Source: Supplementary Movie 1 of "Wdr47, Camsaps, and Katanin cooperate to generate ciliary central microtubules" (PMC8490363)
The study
The authors work on mouse cells that carry many motile cilia. They ask how the central pair of microtubules inside such cilia is made, and test the roles of several proteins, among them the WD40-repeat protein Wdr47, using knockout mice and cultured cells.

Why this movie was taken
It compares ciliary motility between Wdr47 genotypes. Ependymal cells (mEPCs) were derived from E18.5 mouse embryos, serum starved at day 0 to induce the formation of multiple cilia, and cultured to day 10. Three panels side by side, labelled in the frames: Wdr47+/+ (wild type, left), Wdr47+/- (heterozygous, middle) and Wdr47-/- (knockout, right). The images are greyscale live views; no fluorescent marker is described for this movie. Recorded at 140 frames per second (about 7 ms per frame) and played back at 10 frames per second; the printed clock runs from 0 to 693 ms. No scale bar is visible in the frames supplied.

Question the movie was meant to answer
How do the cilia move in cells of each genotype, and does their motion depend on Wdr47?

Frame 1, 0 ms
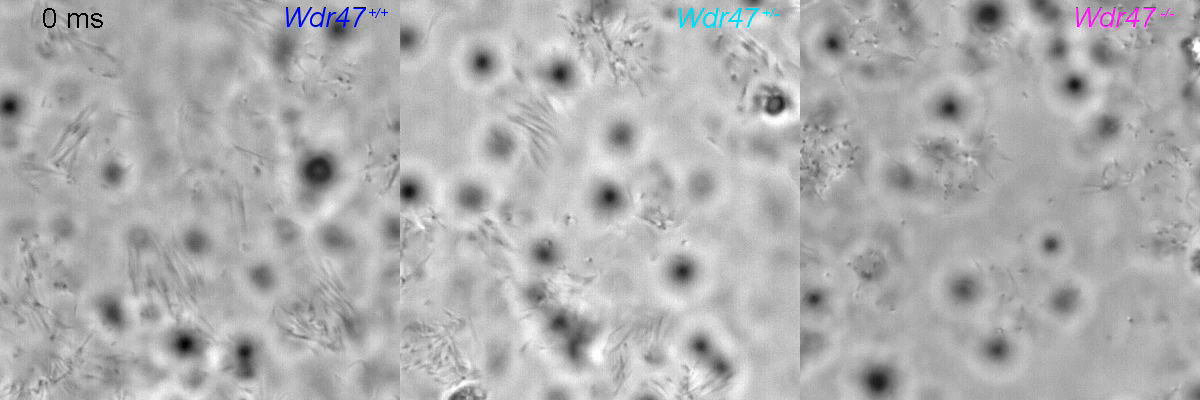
Each multiciliated ependymal cell carries a tuft of motile cilia on its apical surface, which in the brain's ventricles helps drive cerebrospinal fluid. In motile cilia generally, dynein motors slide nine outer doublet microtubules past one another, and anchoring and linkers turn the sliding into bending. In ependymal cilia, a central pair of microtubules signals through the radial spokes to regulate which dyneins pull, keeping the beat planar and back-and-forth. From other work, 9+2 cilia that lose the central pair often stall or rotate. The experiment asks whether motion depends on Wdr47, a candidate for building that pair.

At day 10 after serum starvation, cells of all three genotypes have made multiple cilia, so Wdr47 is not strictly required to grow them. Wild-type and heterozygous cells bear tufts in which many cilia lie as long, roughly parallel shafts, as if caught at similar points of a stroke, although other tufts look tangled. Knockout tufts appear as patches of short, speckled profiles with little common direction. That could mean shorter cilia, cilia pointing up toward the viewer, or lost coordination; focus and tilt also affect apparent length. One frame cannot show beating, so whether these cilia move, and in what pattern, remains open.

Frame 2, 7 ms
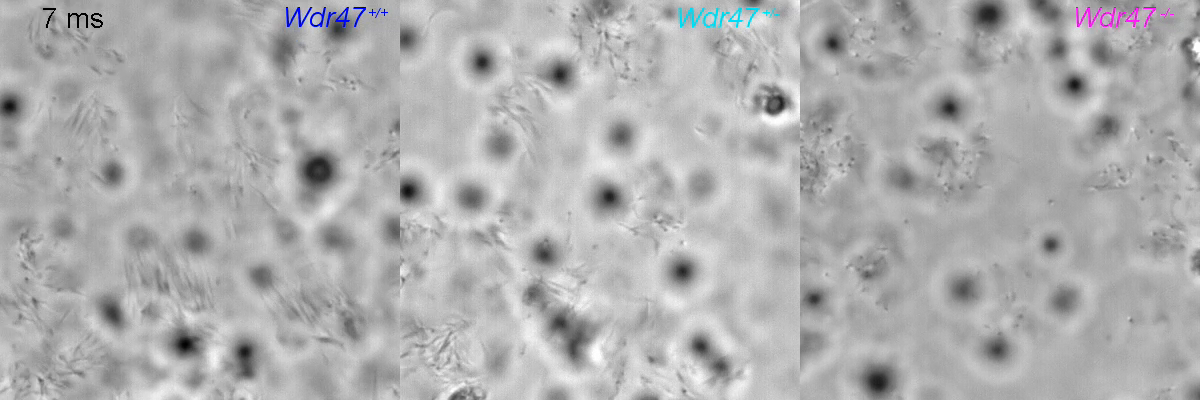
Wild-type cilia are actively beating: within 7 ms whole tufts have taken up new postures while the neighbouring cell-body features stay put, so neither drift nor slow bending explains the change. In one wild-type tuft, crowded, curved profiles give way to long, roughly parallel shafts reaching away from the patch. The tangle in the first frame was therefore, at least here, probably a passing stage of the stroke rather than permanent disorder. Many dyneins must be driving doublet sliding in near synchrony across that tuft. Heterozygous cilia also move, with one fan of long shafts becoming shorter, bent profiles, so one Wdr47 copy supports rapid motion.

Knockout cilia are not frozen either. Speckles rearrange and a few profiles reorient, but the patches largely keep their place and no long, aligned sweep appears. One interval cannot distinguish rotation from weak or uncoordinated beating.

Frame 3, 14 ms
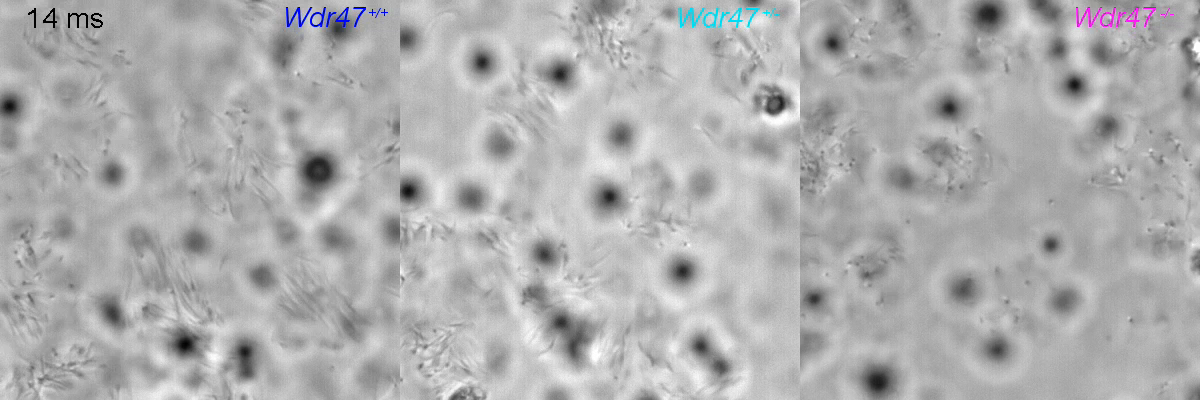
Wild-type cilia are carrying their strokes onward as groups. In two neighbouring tufts the shafts stay roughly parallel while the whole set swings to a new slant, and in another they become more curved. Neighbouring cilia therefore keep similar phases, probably because the fluid each one moves pushes on the next, with dynein activity switching in a regulated order within each axoneme.

Heterozygous cilia match this speed. One fan straightens into parallel shafts, and another tuft goes from a compact bundle to splayed, bent profiles, while nearby cell bodies stay put. Different tufts are caught at different stages, so beating seems coordinated within a tuft but not across the culture.

Knockout patches again keep their outlines while their fine speckle changes. Where cilia stand far enough apart to follow, at a sparse patch between cell bodies, two tips have each moved along a curved path through about a quarter of a circle since 0 ms, in the same sense. That is too orderly for thermal jitter. Rotation would produce it, but so would one limb of a curved stroke, so the rest of the path is needed.

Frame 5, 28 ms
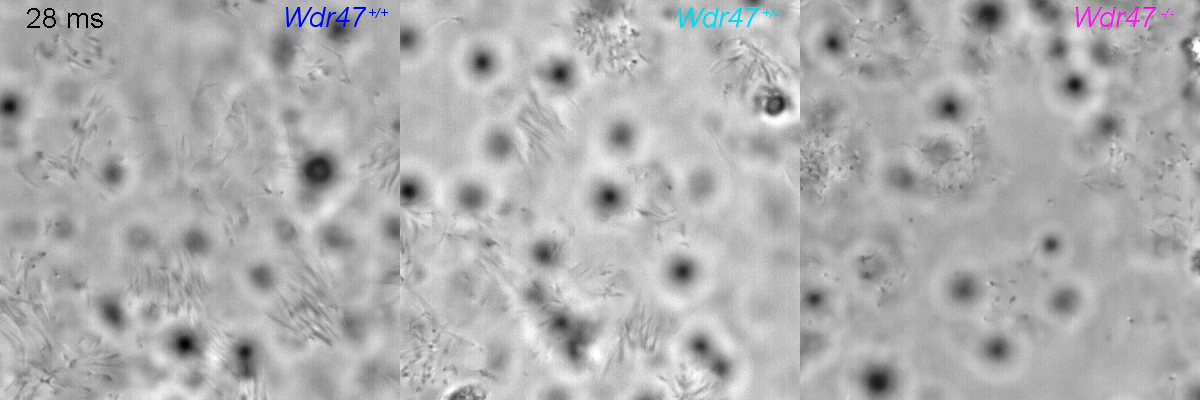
Wild-type tufts are moving through different parts of the stroke. In one, the long shafts seen at 14 ms bend into hooks and then mostly fade to a few short profiles. The tuft beside it shortens into a row of small parallel shafts, while another straightens and fans outward. Cilia cannot change length in milliseconds, so this shortening must come from bending or tilting, with some shafts leaving focus. The bend probably travels along each axoneme as dynein activity switches between groups of doublets.

Heterozygous cilia make similarly large changes. One fan sharpens into parallel shafts, and splayed cilia beside the cell clump gather into a compact, more upright bundle.

Knockout cilia are turning rather than swinging. Two well-separated tips have now passed the halfway point of a circle since 0 ms, stepping the same way in every frame, clockwise as the movie shows them. A back-and-forth stroke would have to turn around, and neither tip has. Their dyneins are probably firing in sequence around the axoneme instead of alternating between two opposite sides. Neither path has closed yet.

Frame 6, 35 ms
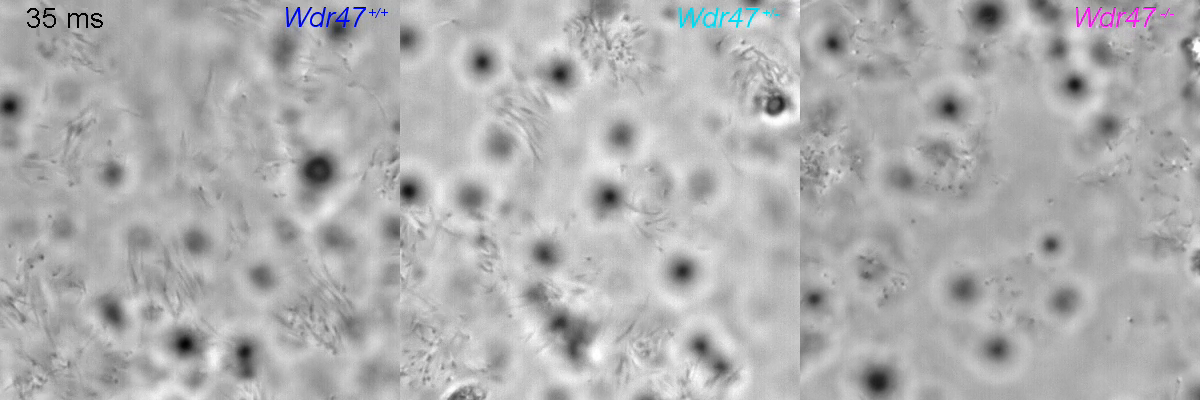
Heterozygous cilia have moved from a straight phase of the stroke into a bent one. The fan that was straight and parallel at 28 ms now curves as a set around the neighbouring cell body, all in the same direction. A shared curve suggests that dyneins on corresponding doublets are active together in neighbouring axonemes, with the bend probably spreading along each shaft. Elsewhere, the upright bundle beside the cell clump splays again, and curved shafts come into view at another patch, so tufts remain out of step with one another.

Wild-type neighbours also exchange postures: the tuft that had fanned into long shafts collapses into short, crowded profiles, as it was at 0 ms, so its first full beat has taken about 35 ms. The row of small shafts beside it lengthens and slants.

Knockout tips keep going round the same way. In the time of that one wild-type beat, the two separated tips have covered only about two-thirds of a circle without reversing. Their turning is therefore slower than the wild-type beat, and it lacks the reversal that defines a stroke.

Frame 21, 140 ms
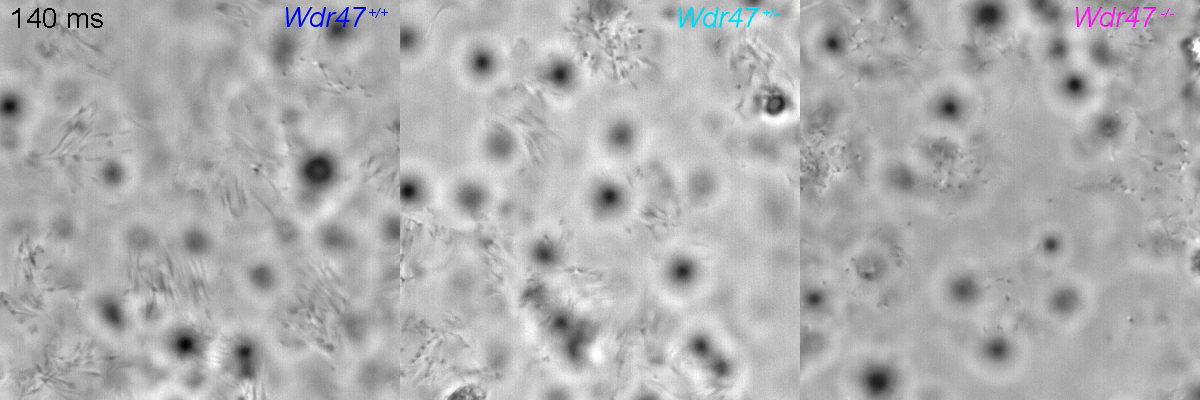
Wild-type and heterozygous cilia are now cycling repeatedly rather than making single strokes. One wild-type tuft has curved, crowded tips at 35 and 105 ms, straightens into long parallel shafts, and by 140 ms is again splayed with crowded tips, which fits a beat of about 35 ms, or 28 per second. The heterozygous fan arches around its cell body, opens into straight shafts and returns slightly faster, about every 32 ms. Each cycle probably requires dyneins on opposing doublets to take turns. One Wdr47 copy appears to sustain this rhythm.

Knockout tips are rotating. The isolated tip beside a cell body has made nearly two more laps since 35 ms, always clockwise as the movie shows it and never stepping back, at about 17 turns per second. In a neighbouring patch several tips sweep around a shared rim, and similar arrangements recur about every 70 ms. The patches hold their outlines and look speckled because each tip circles over a small area while its base stays put. Dyneins are clearly active; what is missing is the alternation that makes a planar stroke.

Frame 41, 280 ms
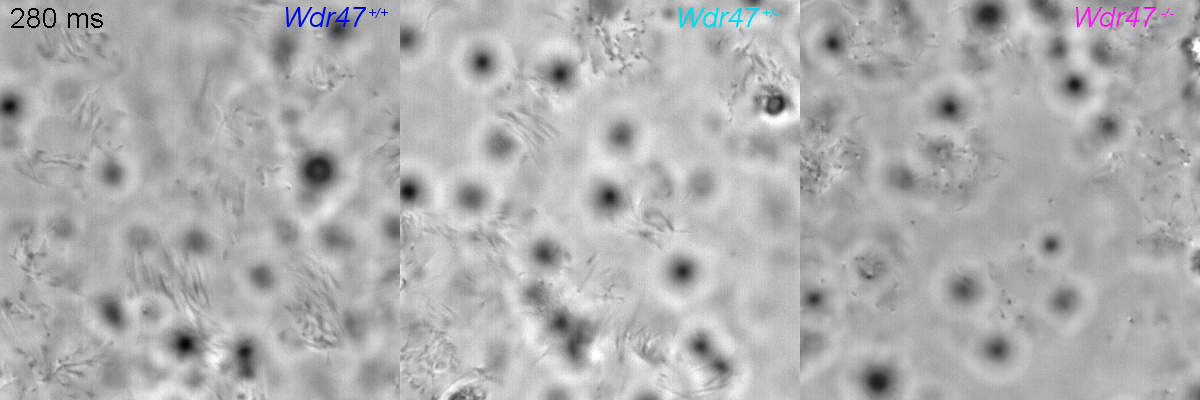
Wild-type and heterozygous cilia sustain their beat, with no sign of slowing or of tufts losing internal order. The wild-type tuft with crowded, curved tips at 245 ms extends into long parallel shafts, then is crowded and curved again by 280 ms. That return fits about 35 ms per beat, so ATP-driven dynein switching is probably holding its rhythm over about eight beats since the start. The heterozygous fan again arches around its cell body and straightens within a similar time, so one Wdr47 copy still supports a near-normal-looking cycle.

Knockout cilia keep rotating in place. The isolated tip completes a little over two further laps, about five since the start, against eight beats in the wild-type tuft, still with no reversal. Motion this steady and one-directional needs dynein work and rules out thermal jitter for this cilium. In other work, axonemes of Wdr47 knockout cilia lacked both central microtubules (PMC12979858), and losing the central pair turns a whip-like beat into a rotatory one in mammalian multicilia. That is the likely cause here, although the axoneme's interior is not resolved in this movie.

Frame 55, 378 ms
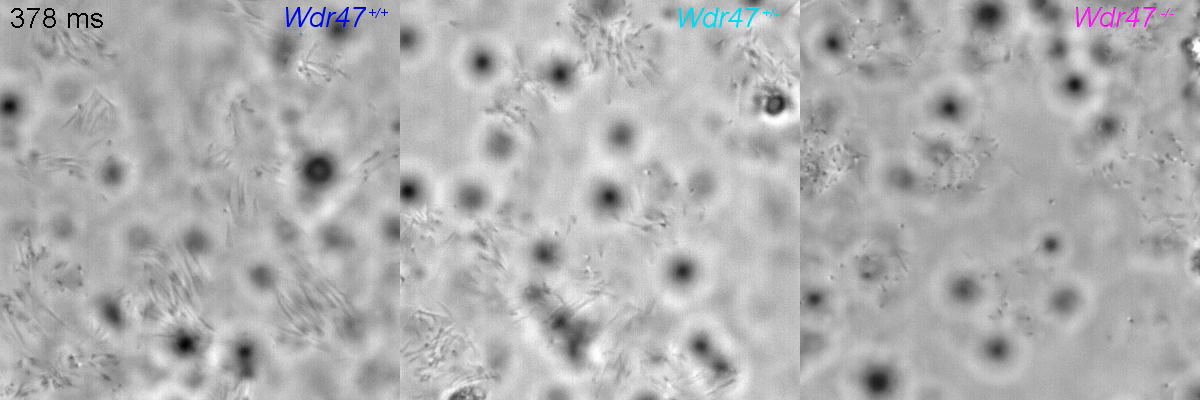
Wild-type and heterozygous cilia have kept their vigorous, group-wise beating, and neither genotype shows tiring or loss of internal order. One wild-type tuft has long, slanted, roughly parallel shafts at 343 ms, splays and flattens, then shows long shafts again by 378 ms, which still fits about 35 ms per beat.

The heterozygous fan arches around its cell body at 343 ms, but at 378 ms it is short and bent. It is already further into its next cycle, because it beats at about 32 per second against 28 in that wild-type tuft. Local drag and dynein activity could give each tuft its own timing, and other heterozygous tufts beat more slowly, so this is no sign of a gene-dose effect.

Knockout tips go on circling within unchanged patch outlines. The isolated tip makes about one and three-quarter laps in the time of almost three wild-type beats, still clockwise as viewed. Wdr47 is thus needed for the form of the stroke, not for motility itself. Dyneins probably keep firing in turn around the axoneme, with nothing to restrict the bend to one plane.

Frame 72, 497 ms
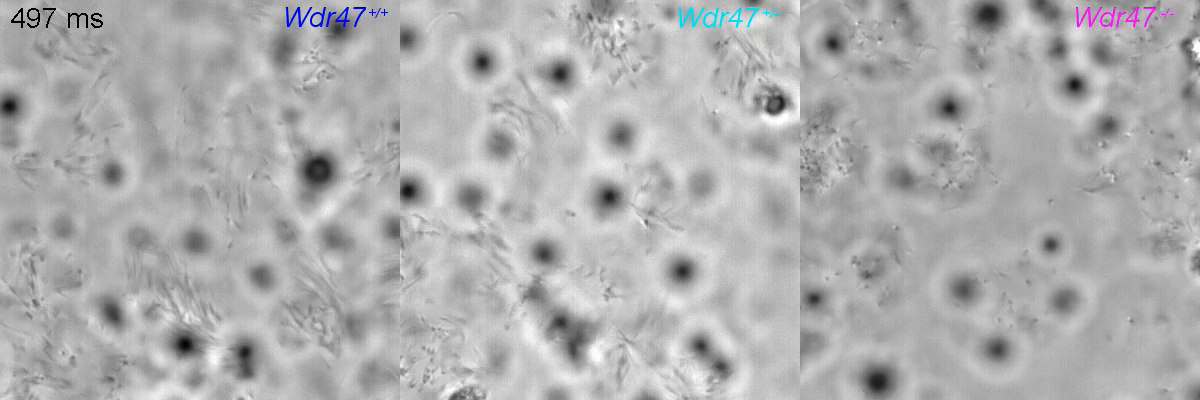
Wild-type and heterozygous cilia have kept the same state over roughly three or four more beats, with no fatigue or loss of order within tufts. A wild-type tuft has crowded, curved tips at 462 ms, lies mainly as long, slanted shafts for the next 28 ms, then is curved and crowded again at 497 ms. Ordered dynein switching would give this regular alternation; with about five samples per beat, the relative lengths of forward and return strokes cannot be judged.

The heterozygous fan is straight and parallel at 462 and 490 ms and arches around its cell body by 497 ms, so one Wdr47 copy still sustains a comparable rhythm.

Knockout patches stay in place while their tips turn. The isolated tip makes about two more laps in the same sense. A few cilia near the edge of the culture field lie as short, slanted shafts at 497 ms, probably because a rotating cilium shows its shaft when it leans and only its tip when it points at the viewer. Such circling would probably propel fluid poorly; no flow is measured here.

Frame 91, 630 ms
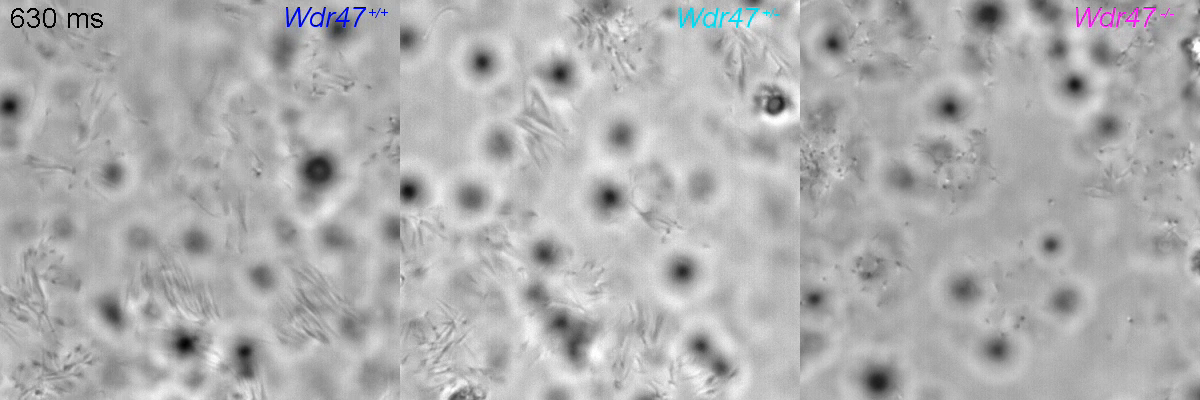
Wild-type cilia are still running the same beat after roughly 18 cycles, and one tuft now shows its stages in order. Its long, slanted shafts at 595 ms shorten into crowded tips, curve together into arcs, gather into a bent bundle, flatten, and extend again by 630 ms. This ordered, tuft-wide return in about 35 ms is what regulated dynein switching along each axoneme would produce.

Heterozygous tufts also keep bending and straightening as groups, with the fan beside its cell body ending as straight, partly crossing shafts, so one Wdr47 copy remains sufficient for vigorous motion.

Knockout tips keep circling inside the same patch outlines. The isolated tip has made about 11 laps since the start, two of them in this interval, without once turning back, while the wild-type tuft has beaten some 18 times. Rotation is therefore a stable state of these axonemes rather than a faltering stroke. It probably reflects dynein activity that travels around the ring of doublets, unchecked by a central pair; the movie cannot show the doublets or the pair.

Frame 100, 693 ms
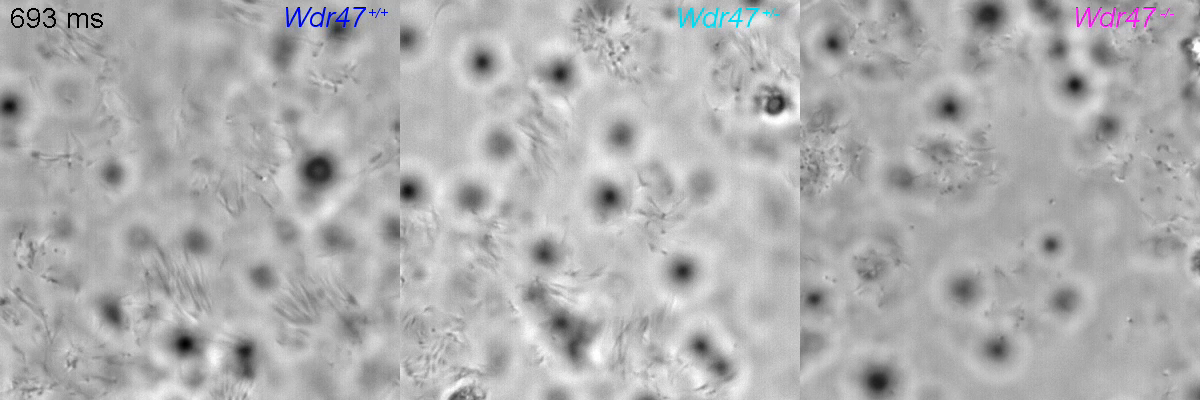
Wild-type and heterozygous cilia end the recording still beating vigorously, the clearest wild-type tuft after about 20 beats. A heterozygous tuft below the cell bodies shows part of an ordered stroke: short profiles at 665 ms curve into shared arcs, gather into a slanted bundle by 679 ms, hold that direction at 686 ms, and begin to shorten at 693 ms. The tuft showed a similar bundle at about 630 ms, so its beat takes about 50 ms, slower than the 32 ms of the heterozygous fan. One Wdr47 copy thus supports a full cycle, with each tuft keeping its own pace. Wild-type shafts also tilt and curve as sets.

Knockout tips finish as they began, circling in place; the isolated tip has made nearly 12 laps in 693 ms, about 17 per second, always the same way. A planar, back-and-forth stroke therefore depends on Wdr47, while making cilia and powering them do not. Central-pair loss, known in Wdr47 knockout ependymal cells (PMC11781205), would explain this by leaving dyneins active without a fixed beating plane. Whether these cilia are also shorter is not shown.

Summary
Multiciliated ependymal cells beat their cilia when dynein motors slide outer doublet microtubules. In 9+2 cilia, the central pair and radial spokes help choose which dyneins pull, giving a back-and-forth stroke. At 0 ms all three genotypes already carry cilia, so Wdr47 is not strictly required to grow them. By 7 ms, wild-type and heterozygous tufts have changed posture, and over the next frames they straighten, bend and tilt as groups. The clearest wild-type tufts beat every 35 ms (about 28 per second) to the end, with no slowing; other tufts range over roughly 20–30 per second in wild type and 18–33 in heterozygotes. Knockout patches stay in place, but their tips rotate. An isolated tip makes nearly 12 laps in 693 ms, about 17 per second, never reversing, and others circle at roughly 14–21 per second. Their dyneins are active but no longer held to one plane.

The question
Motion depends on Wdr47. Wild-type and heterozygous cilia mostly swing back and forth in coordinated groups, and one Wdr47 copy appears sufficient by eye. Knockout cilia rotate: compare the wild-type cycle at 595–630 ms with isolated knockout tips followed from 0 to 140 ms, which go round twice without turning back. The same search for persistently circling tips found 37 sites in the knockout field, three in the wild-type and none in the heterozygous field. In dense knockout patches single tips cannot be separated, and one field per genotype shows no variability between cells; one sparse wild-type tuft also moved irregularly. The axoneme is not visible here. Other work finds the central pair missing in Wdr47 knockout cilia (PMC12979858, PMC11781205). In the study's companion movie, a knockout cell expressing GFP-Wdr47 regains a group-wise sweep beside neighbours that stay speckled, which ties the defect to Wdr47.

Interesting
1. Cilia within a wild-type or heterozygous tuft stay nearly in phase, while separate tufts are at different stages (28 and 35 ms). Fluid coupling may act strongly within a cell and weakly between cells. I am fairly sure of the pattern, less of the cause. Raising medium viscosity or imposing flow while mapping phase would test it.

2. Each tuft keeps its own pace: in the heterozygous field one fan returns about every 32 ms, another tuft about every 50 ms, and both hold their rhythm. Load, cilium number or dynein activity could set it. The spread is well supported for this field; its cause is not, and it does not separate the genotypes. Beat rates of many tufts per genotype would test it.

3. Nearly all the knockout sites (36 of 37) turn clockwise as the movie shows them, and more slowly than most normal tufts beat. A shared handedness suggests the ring of doublets itself has a preferred firing order that the central pair normally overrides. Ependymal cilia lacking the radial spoke head protein Rsph4a also rotate clockwise, among other irregular motions (PMC7147805), which fits. I am confident of the direction in this field, less of the mechanism. Side-view imaging of single cilia, and dynein mutants on the knockout background, would test it.

